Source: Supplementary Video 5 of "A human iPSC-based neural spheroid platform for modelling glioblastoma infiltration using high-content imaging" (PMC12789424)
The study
The authors grow neural spheroids from human iPSCs (wild-type line carrying doxycycline-inducible NGN2, which makes cortical-like excitatory neurons). On laminin the spheroids extend radial axons. Patient-derived glioblastoma cells (GBM1, GBM20) or control cells are added, and their movement and entry into spheroids are measured.

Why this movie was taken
It is the non-tumour control with axons. The added cells are NS17, a human neural stem cell line; companion movies show NS17 without axons and the two glioblastoma lines. Imaging is label-free quantitative phase (Livecyte), so grey brightness is not a fluorescent marker. Coloured outlines are the software's cell masks; the meaning of individual colours is not stated. Single panel: axons run roughly horizontally, and the paper places the neural spheroid on the right side of the imaging field. One image every 15 min for 24 h; the printed clock runs from 00:00 to 23:59, read as hours:minutes. No scale bar is visible. No drug is mentioned.

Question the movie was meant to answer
How do non-tumour neural stem cells behave among axons over a day, and does their movement have any relation to the axons or the spheroid?

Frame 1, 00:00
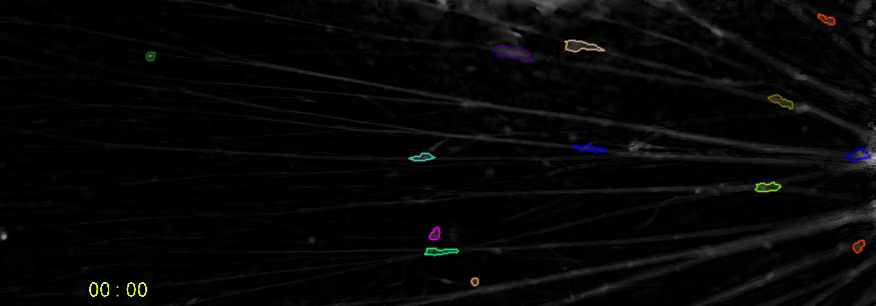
Human iPSC-derived neurons, driven by NGN2 toward a cortical-like excitatory identity, have built a radial axon array on laminin, to which NS17 neural stem cells have been added. The axons bundle into thick fascicles where they converge on the spheroid and thin out into fine strands farther away. Quantitative phase reports dry mass, so dense fascicles and cell bodies stand out.

Growing axons pull themselves forward with growth cones that couple actin flow to laminin, and they adhere to one another through cell adhesion molecules. In other systems, migrating young neurons extend a leading process and then bring up the cell body (PMC7490296). The experiment asks whether non-tumour cells use the axons this way, and whether they favour the direction of the spheroid, as a baseline for glioblastoma.

At the start, about a dozen objects are outlined, but few are clearly whole NS17 cells. The slender outlines lie along fibres and may be axon segments or swellings, so their alignment does not yet show contact guidance. Most round ones have only about half the area typical of NS17 cells in the companion movie without axons, so they may be small or shrunken cells, fragments or parts of neurons. The best candidate for a whole cell is a dense, irregular body on the central fascicle, not yet outlined. One compact body already lies where fascicles meet the spheroid margin.

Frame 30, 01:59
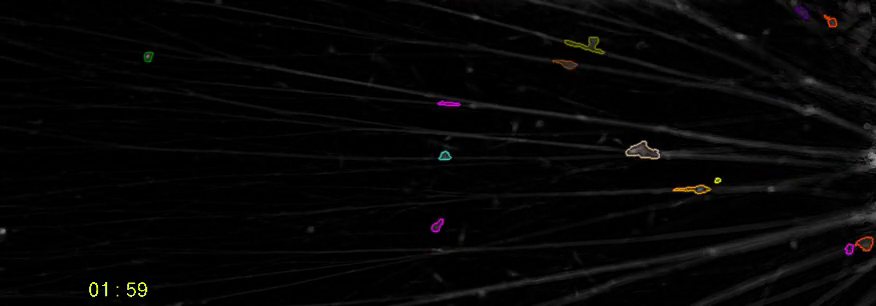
Over these two hours the NS17 cells mostly probe locally, with little net travel. The clearest mover is the cell beside a thin mid-field axon, which creeps toward the spheroid by about one body length while contracting from a spindle into a compact form. A bulkier cell or cell pair on a central fascicle, present but unoutlined at the start, keeps remodelling its edge and barely shifts. A third, between axons, shuffles without a sustained course. Probably actin-driven protrusions are testing axons and laminin, with few adhesions yet converted into persistent traction.

The axon array keeps its layout but is not still. Swellings on fascicles in the inner half of the field slide toward the spheroid by about one small-cell diameter, and a dense body on a fascicle near the spheroid goes with them, while the thin outer axons stay put, so stage drift does not explain it. Axons are contractile and hold tension in other systems (PMC5660205), so the fascicles are probably being drawn in. A slow spheroidward shift of anything attached to them is therefore not evidence of attraction.

Several slender "cells" lose their outlines while the fibres remain, so they were probably axon segments.

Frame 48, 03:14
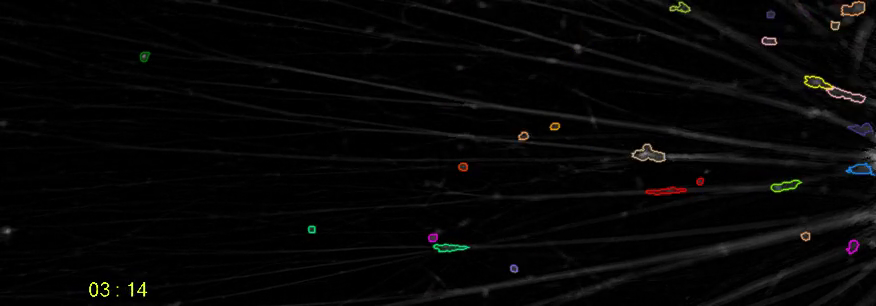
NS17 cells are now moving, but without a shared direction, which argues against a strong pull from the spheroid at this stage. The small cell beside the thin mid-field axon turns its earlier creep into a steady run of over a body length, partly spheroidward and partly across the array, staying rounded. A neighbour below it slips sideways in one quick step, rounds up and stops near a thin fibre. On an upper axon, a cell that projected from the fibre settles against it and creeps away from the spheroid, against the direction in which the fascicles slide, so it is probably crawling under its own traction.

A dense body on a fascicle near the spheroid moves inward by about half its diameter, at the same even pace as before. Its outline lengthens along the fibre, but the dense core does not change pace, so the longer outline probably takes in fibre rather than a leading process. Swellings on neighbouring fascicles shift the same way, so carriage by the axons explains this movement as well as crawling does.

The extra outlines near the spheroid largely mark existing structures, so they do not show recruitment.

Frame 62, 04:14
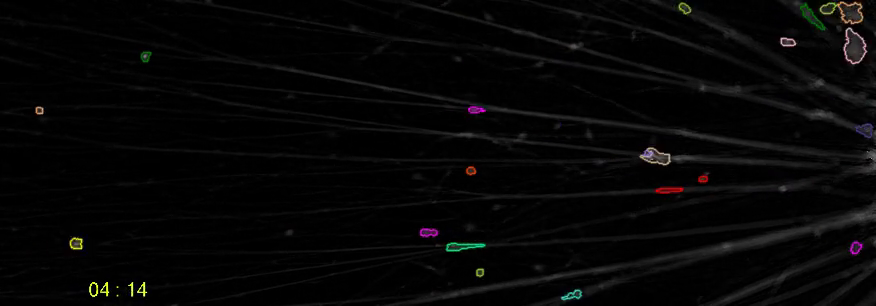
Real migration now appears, in both directions. Far from the spheroid, a rounded cell near the field edge runs spheroidward about five cell diameters, pausing midway, and a smaller cell above it probably advances the same way. Close to the spheroid, a compact cell between fascicles glides inward by over a body length, faster than the fascicles beside it slide, then slows. Yet another small cell creeps steadily away by about two diameters, and the earlier between-axon runner stalls. More of the clear movers head inward, but cells entering from the far edge can only be seen moving inward, so attraction remains unproven.

Most travel lies near the axon axis, though the movers are not clearly gripping thick fibres. Laminin or faint neurites may provide the traction, with bursts and pauses reflecting adhesion turnover.

The bulky cell on the central fascicle reshapes and shifts slightly inward. The dense axonal body keeps inching spheroidward by about half its diameter. Both shifts resemble those of axonal swellings on nearby fascicles, so the axons may be carrying them. New or lost outlines beside the spheroid mostly track persistent material.

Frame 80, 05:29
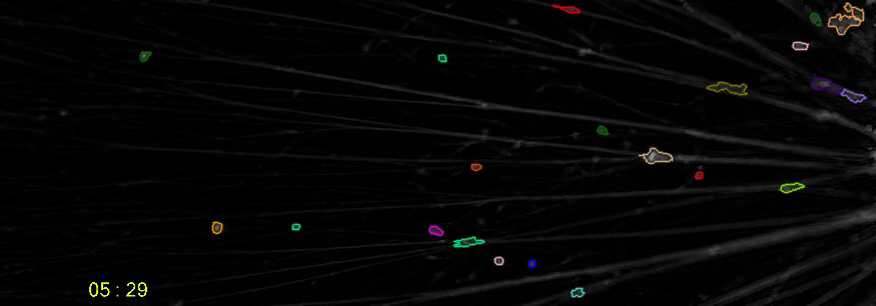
The population now splits clearly into one sustained runner and many near-stationary cells. The rounded cell from the far edge keeps travelling spheroidward at a nearly even pace, covering roughly ten cell diameters without its earlier pause. Its neighbours barely move, so culture-wide drift is unlikely. It stays compact and off the thick fascicles. NS17 cells in the companion without axons almost never move this fast, so it could be a loosely attached body rolling or carried along as well as a cell making fast, short-lived adhesions to laminin or faint neurites.

The smaller cell above it also advances until its outline is lost. Below mid-field, another small cell creeps two diameters inward while cutting across the array, and the compact cell between fascicles near the spheroid continues inward by about a body length. One small neighbour still edges outward. The inward bias is stronger but rests on few cells.

The bulky fascicle cell remodels its edges without net progress, probably held by strong adhesion. Dense bodies and swellings on several axons inch inward together, so fascicles sliding toward the spheroid, perhaps under tension, explain those shifts better than independent crawling.

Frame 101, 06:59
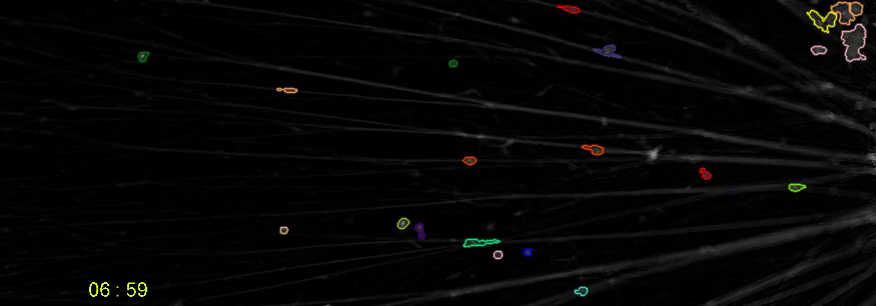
The fastest cell keeps running spheroidward, but in bursts. It nearly stops for about half an hour as it reaches a small, almost stationary body in its path, then passes it and speeds up, covering about 14 of its diameters overall and ending beside another cell. Contact may briefly disrupt its protrusion, but the pause could be chance. The cell it reaches reshapes and shifts outward by about a body length, so travel is still not uniformly inward.

The bulky cell on the central fascicle changes state. It withdraws its broad edges, rounds, and ends as a compact, bright core with fine projections. Concentrated dry mass fits actomyosin contraction, either before mitosis or in stress or death; no division is visible. Swellings ahead of it on the fascicle keep sliding inward while it stays in place, so it is not simply carried. A nearby slender outline on a fibre may be a small cell stretching along it or only fibre.

On an upper axon, a dense body leaves its fibre and advances about two body diameters with projections. That outpaces the sliding axons, so it is probably a migrating cell. The compact cell between fascicles near the spheroid also drifts inward; larger masks there mainly capture existing material.

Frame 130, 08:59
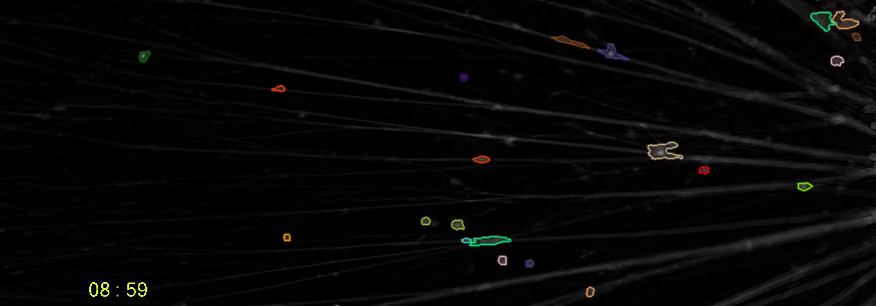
The bulky NS17 cell on the central fascicle recovers from its contracted state: it stays compact for about the first hour, then flattens, with a forked outline toward the spheroid. The fork follows two diverging fibres, so its tips may include axon. It remains one cell, so the earlier rounding now fits reversible actomyosin contraction better than mitosis or death. It advances only slightly, and no farther than swellings on the same fascicle.

The fast runner's travel is again broken by contact. It dwells for about an hour beside a slower neighbour, the two shifting slowly together, then crosses to its spheroid side in a quick step and slows near the next cell. That makes contact a more plausible brake, though an identity swap at the crossing is possible.

Near the spheroid, the dense body on its fascicle keeps gliding inward at the same even pace, under one diameter in these two hours. Its outline repeatedly gains and loses a short extension along the fibre with no change in speed, so this is carriage or steady creep, not a visible protrusion and traction cycle. The round cell between fascicles by the margin drifts inward by about its own length. Others barely move, so the inward bias stays modest.

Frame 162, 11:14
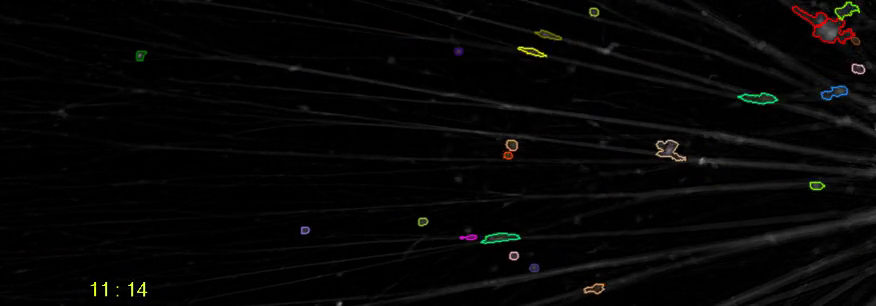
The cells still differ sharply in motility. The fast runner escapes its earlier stall and covers some nine diameters within half an hour. It then stays against an axon for about a quarter of an hour with a slender extension toward the spheroid, and by 10:14 is round again, off the fibre and farther in. This is possible axon engagement, but the extension lies exactly on the fibre and may be axon. Its outline is later lost.

Near the spheroid, the dense body on its fascicle keeps its slow, even glide of about one diameter in this interval. Its outline lengthens at both ends around 09:59 and shortens again, but the core neither pauses nor jumps, so no traction cycle is shown; swellings on neighbouring fascicles travel a similar distance. A round neighbour between fascicles drifts steadily inward by one to two lengths. At mid-field, another cell creeps inward until it abuts a stationary one, while a small cell farther out advances, then partly reverses.

The bulky fascicle cell repeatedly remodels with little net progress. By the spheroid margin, a dense mass, perhaps clustered cells, gathers between 09:29 and 09:59 and later has an arm pointing outward, so protrusion is not uniformly spheroidward. The new elongated outline on a nearby fascicle marks pre-existing material, not an arrival.

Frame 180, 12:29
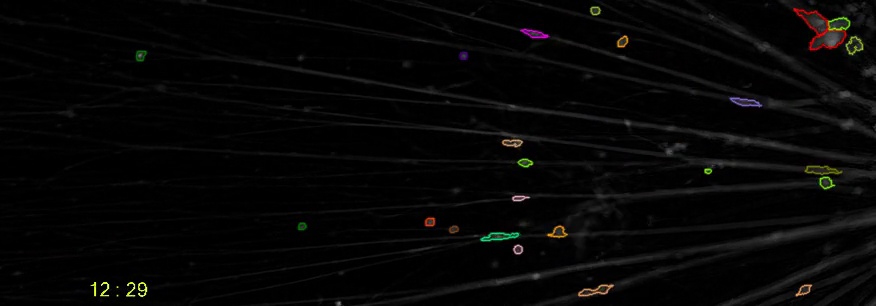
Slow carriage and short, separate excursions continue, with little ground gained. The dense body near the spheroid glides inward by about one diameter at its usual pace while its outline extends along the fibre on one or both sides and then rounds up. Because its speed does not follow its shape, this does not show front adhesion and rear release; the fascicle may be carrying it.

At mid-field, the abutting pair separates. The lower cell moves inward by one to two body lengths, while its neighbour stays and stretches along the axon direction, so contact is not a lasting brake here. The dense body on the upper axon loses its projections, compacts, comes off the fibre and advances slightly, which fits a migrating cell.

The bulky fascicle cell still remodels in place; it ends dim and unoutlined, possibly flattened. By the spheroid margin, a neighbour closes onto the presumed cluster, whose outward process persists.

A large, diffuse mass near mid-field was far toward the outer field 15 minutes earlier, probably floating material rather than a crawling cell. The new outline beside it is therefore not evidence of migration.

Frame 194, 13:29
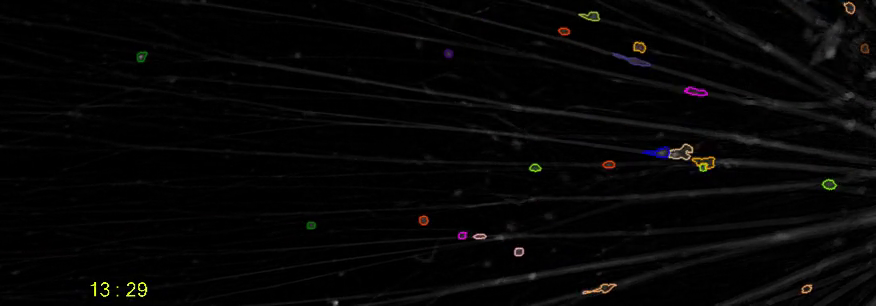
A small cell appears to migrate up to the bulky fascicle cell, slowing as it makes contact. It covers about three of its own diameters over 45 minutes, far faster than the fascicle slides, then abuts the larger cell. A thin tail trails outward along the fibre; it could be an attached rear or only fibre, and the cell's identity is inferred across changing outlines. The bulky cell goes from elongated to branched to compact with little net progress, so it is probably anchored to its fascicle.

Just spheroidward of this pair, a tiny cell shows a short process and ends against a fascicle, possibly engaging it. On the upper side of the array, one cell drifts steadily inward by about 1.5 body lengths while another moves outward by nearly two, again arguing against uniform attraction. The dense body near the spheroid moves inward by only a fraction of its diameter, like the axon swellings around it.

The marginal cluster persists and reshapes despite losing its outline. The mid-field diffuse mass is gone within 15 minutes, supporting floating material.

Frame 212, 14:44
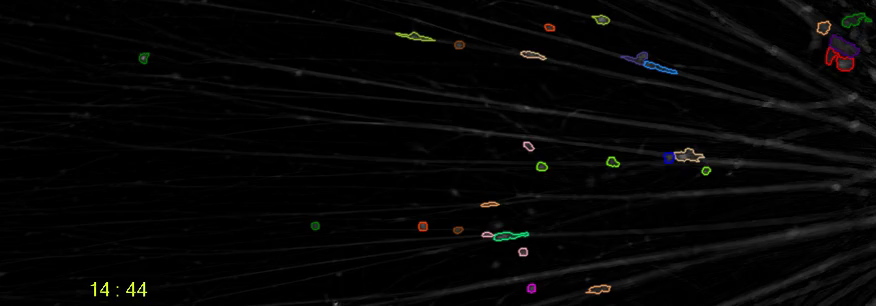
The presumed cluster at the spheroid margin withdraws its outward process, resolves into two rounded bodies and shifts inward by somewhat under one body diameter. This fits contractile release of an outer attachment and supports a group of cells; division cannot be inferred from the new boundary.

The small cell stays against the bulky fascicle cell, and the two move inward together. Its apparent tail lengthens and shortens between images along an unchanged fibre, so it says little about rear adhesion. The bulky cell lengthens spheroidward with little net gain over the swelling ahead of it on the fascicle. The dense body near the spheroid continues its even glide, about half a diameter, also seen when its outline is missing.

On the upper side, a cell shifts sideways and ends apparently seated on an axon, possibly engaging it. Another goes outward by over a body length, undoing its earlier inward step, while a fainter neighbour advances inward after a brief reversal. Direction therefore remains mixed. The elongated mid-field outlines mostly mark existing fibres or material, not arrivals.

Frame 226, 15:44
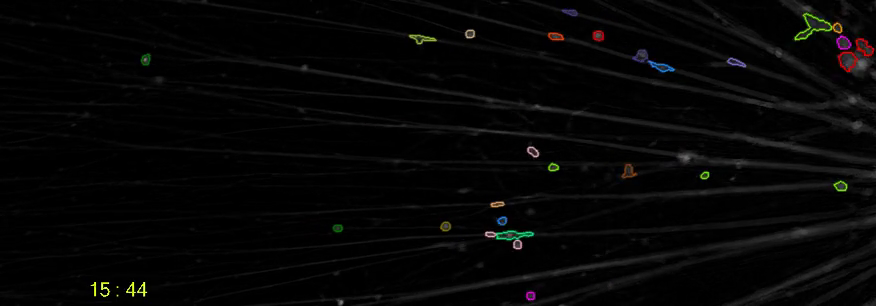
The cells at the spheroid margin are protruding vigorously without clearly invading. Their packed bodies broaden by 15:14, and by 15:29 one has sent a thick process toward a nearby fascicle junction. That process is gone by 15:44, leaving rounded bodies, while an upper neighbour holds a forked process pointing away from the spheroid. This probably reflects actin-driven probing, with contraction recalling the process that failed to anchor. The group now resolves into more than the two bodies I described, but that could be spreading apart rather than division.

On the lower side far from the spheroid, two small NS17 cells advance inward by about 2.5 diameters, one fairly steadily and one after a pause. On the upper side, another rounds and crosses sideways by about 1.5 diameters, so neither axon direction nor the spheroid dictates every path.

The bulky fascicle cell briefly lengthens inward, then compacts in place; its small partner can no longer be separated from it. The new outline on a fascicle near the spheroid marks a pre-existing dense body.

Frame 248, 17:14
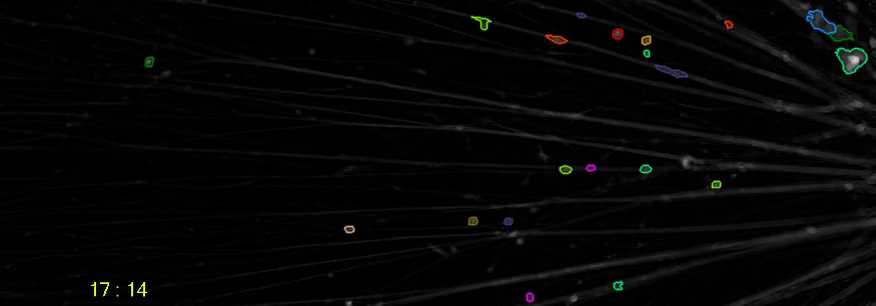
The multicellular group at the spheroid margin gathers into a thicker mass while its edge keeps reshaping. From 16:44 an irregular skirt surrounds a dense core, and by 17:14 the edge is smoother and the core denser. This fits contraction and cell overlap. Because the denser body was already beside the group, it could be merging rather than invasion.

The small cell just below the bulky fascicle cell elongates by 16:59, then rounds and ends displaced sideways toward the lower fascicle by about one body length, a single step that fits extension followed by rear release. The dense body nearer the spheroid continues its even inward glide on its own fascicle. At mid-field, a broad cell compacts after an inward step of roughly 1.5 lengths, then nearly stalls.

On the lower side, two small cells advance inward by about one and 2.5 diameters. On the upper side, one drifts inward nearly two diameters, while another crosses sideways by about 1.5 lengths. The small body left behind it could be a remnant or a separate cell, so division cannot be inferred. A far-field cell barely moves, arguing against uniform drift. The bulky fascicle cell loses its outline, but its dense core remains in place.

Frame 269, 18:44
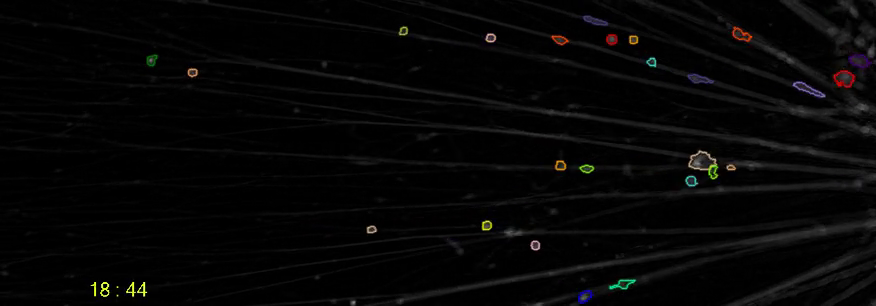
The mid-field cell that had nearly stalled regains persistent traction, speeding up and travelling inward about four of its diameters, probably to end beside the bulky fascicle cell. That large cell stays compact until about 17:44, then flattens and advances about half its length, roughly twice as far as the swelling ahead of it on the same fascicle. This is its first clear crawl relative to the axons for hours; new adhesions probably let its cortex relax and spread. The small cell just below it shifts sideways until it abuts it. Local encounter, by chance or cell-cell adhesion, therefore competes with any inward bias.

At the spheroid margin, the dense mass becomes irregular by 18:14 and separates; one body rounds up farther along the margin, not deeper. This weakens my merging idea and favours transient overlap, although division cannot be excluded.

On the upper side, two elongated outlines shift inward along axons, but they lie on persisting fibres, so gliding cells and axon material cannot be separated. A small nearby cell steps outward late. In the outer field, a cell starts moving inward beside a stationary neighbour, through axons that are not sliding, which points to genuine migration.

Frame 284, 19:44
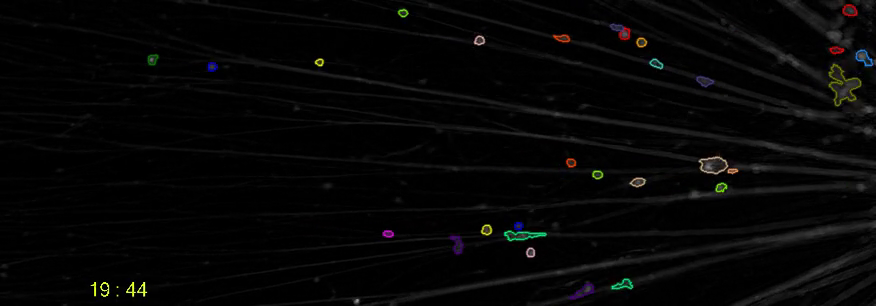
The rounded NS17 cell at the spheroid margin re-spreads. By 18:59 it extends a broad process along the margin, by 19:14 it is elongated and dimmer, consistent with flattening, and by 19:44 it is star-shaped with several projections, though a close neighbour may contribute one lobe. It gains little depth. Probably actin-driven protrusions are gripping in several directions at once, so opposing traction holds it in place. The earlier rounding therefore fits reversible contraction, with no division or entry visible.

The small cell that abutted the bulky fascicle cell separates by 19:14 and moves sideways toward the lower fascicle, by about 1.5 body lengths, so that contact was brief. The bulky cell remodels, then ends smooth and about a third of a length farther inward, again ahead of the sliding of its fascicle.

Elsewhere, small cells advance inward by one to two diameters. The outer-field cell accelerates late beside its stationary neighbour, with no matching movement of the axons there, so its travel is probably its own. On the upper side, one cell moves outward and another sideways. Direction remains mixed. An elongated outline near the spheroid disappears while its fibre persists, so gliding there is doubtful.

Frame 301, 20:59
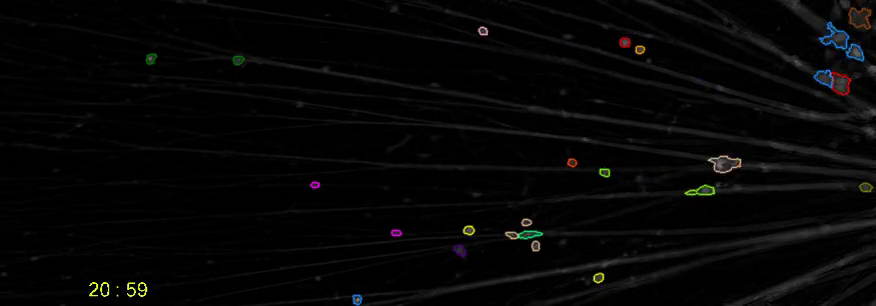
The bulky NS17 cell on the central fascicle keeps crawling slowly, and the order of events fits front spreading before body advance. By 19:59 it fans out a thin, ragged front toward the spheroid while its dense core lags. The core then creeps inward and by 20:59 the cell has compacted about a third of a body length farther on. Probably actin-driven spreading secures new front adhesions, then actomyosin contraction brings up the body. The swelling ahead of it on the fascicle moves most of that distance too, so only part of the advance is the cell's own.

At the spheroid margin, the star-shaped cell compacts by 20:14, re-spreads by 20:29 and compacts again by 20:59. An upper neighbour ends with a forked process pointing outward. This is cyclical probing, without visible deeper entry.

The outer-field cell advances inward about 2.5 diameters beside its stationary neighbour and among axons that stay put, while a lower one moves steadily outward nearly two, so direction stays mixed. The small cell's apparent jump from below the bulky cell onto the lower fascicle is doubtful: dense material already lay there, and a faint body remains at its old site.

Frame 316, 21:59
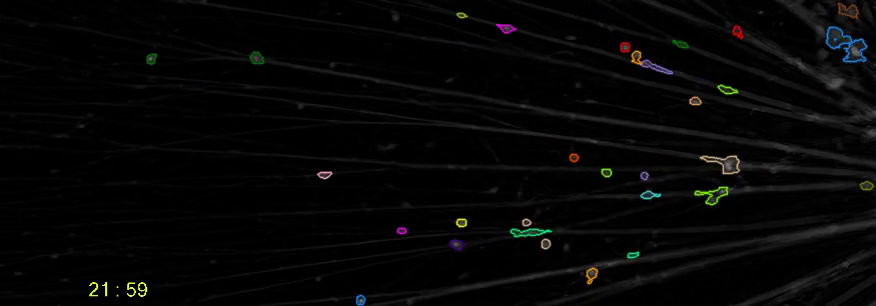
The bulky NS17 cell on the central fascicle reaches without gaining on its fascicle. Its core stays dense and nearly still until about 21:29, a process points toward the spheroid by 21:44, and by 21:59 the cell is compact again and has moved inward by about a quarter of its length. The swelling ahead of it on the same fascicle moves at least as far, so this step can be carriage by the axons. The thin strip trailing outward lies on the fibre and is probably axon.

At the spheroid margin, two abutting cells spread into one broad, thin mass by 21:44, then leave a dense body by 21:59 with no visible deeper entry. Overlap is more likely than fusion. Their upper neighbour withdraws its forked process, while the cell beside it rounds by 21:29 and re-spreads, so probing there remains reversible.

An upper-side cell moves inward by over two diameters before elongating along the axon direction. The outer-field cell advances nearly two while its neighbour stays still. Two lower cells edge outward. Many new upper outlines sit on pre-existing fibres, so they do not show recruitment.

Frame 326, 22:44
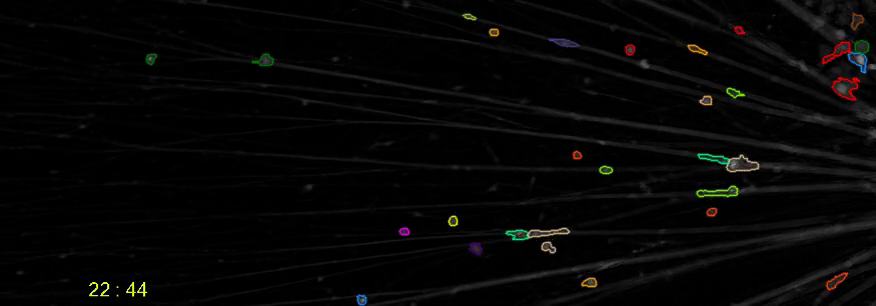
The bulky NS17 cell on the central fascicle is reaching rather than travelling. Its dense core stays compact to about 22:14, then a tapered front extends spheroidward by 22:29 and persists while the core gains a fraction of a cell length, this time slightly more than the fascicle swelling ahead of it. Probably actin has built a new front adhesion, with contraction only beginning to bring the body up. The strip behind it keeps its position along the fibre as its mask detaches.

At the spheroid margin, a cell already sitting on a fascicle is spread and branched at 22:14, compact at 22:29 and re-spread by 22:44, without deeper entry. An upper neighbour sends a process outward, so probing remains reversible and undirected.

On the fascicle below the bulky cell, the branched outline resolves into an elongated one, largely following the fibre, and a small body displaced sideways; they probably overlapped, so division cannot be inferred.

Farther out, two lower neighbours move oppositely by about one diameter each, a mid-field cell shifts outward and sideways, and the outer-field mover slows where it meets a thicker axon, possibly because it now adheres to it. Direction stays mixed.

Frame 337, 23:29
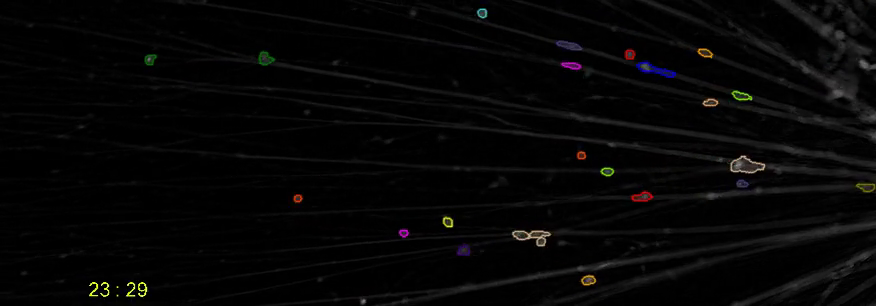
The bulky NS17 cell on the central fascicle converts little of its reach into travel. Its front extends slightly by 22:59, blunts by 23:14 and re-extends by 23:29, while the rear gains only about a tenth of the cell's length, no more than the fascicle itself slides. Front adhesion probably holds, with contraction and rear release slow. Just below it, a small cell probably steps off the neighbouring fascicle by 22:59, then barely moves.

At the spheroid margin, the branched cell broadens by 22:59, possibly overlapping its upper neighbour. Its outline is lost by 23:14, but its dense core remains without moving deeper.

On the lower fascicle, the displaced small body returns to its neighbours by 23:29, and the long outline beside it shortens while the fibre remains, so no cell movement is shown there.

A far-field cell moves outward and sideways about two diameters, while an upper cell crosses axons by a similar distance. Small inward shifts on upper axons are as expected from the sliding fascicles, so direction remains mixed.

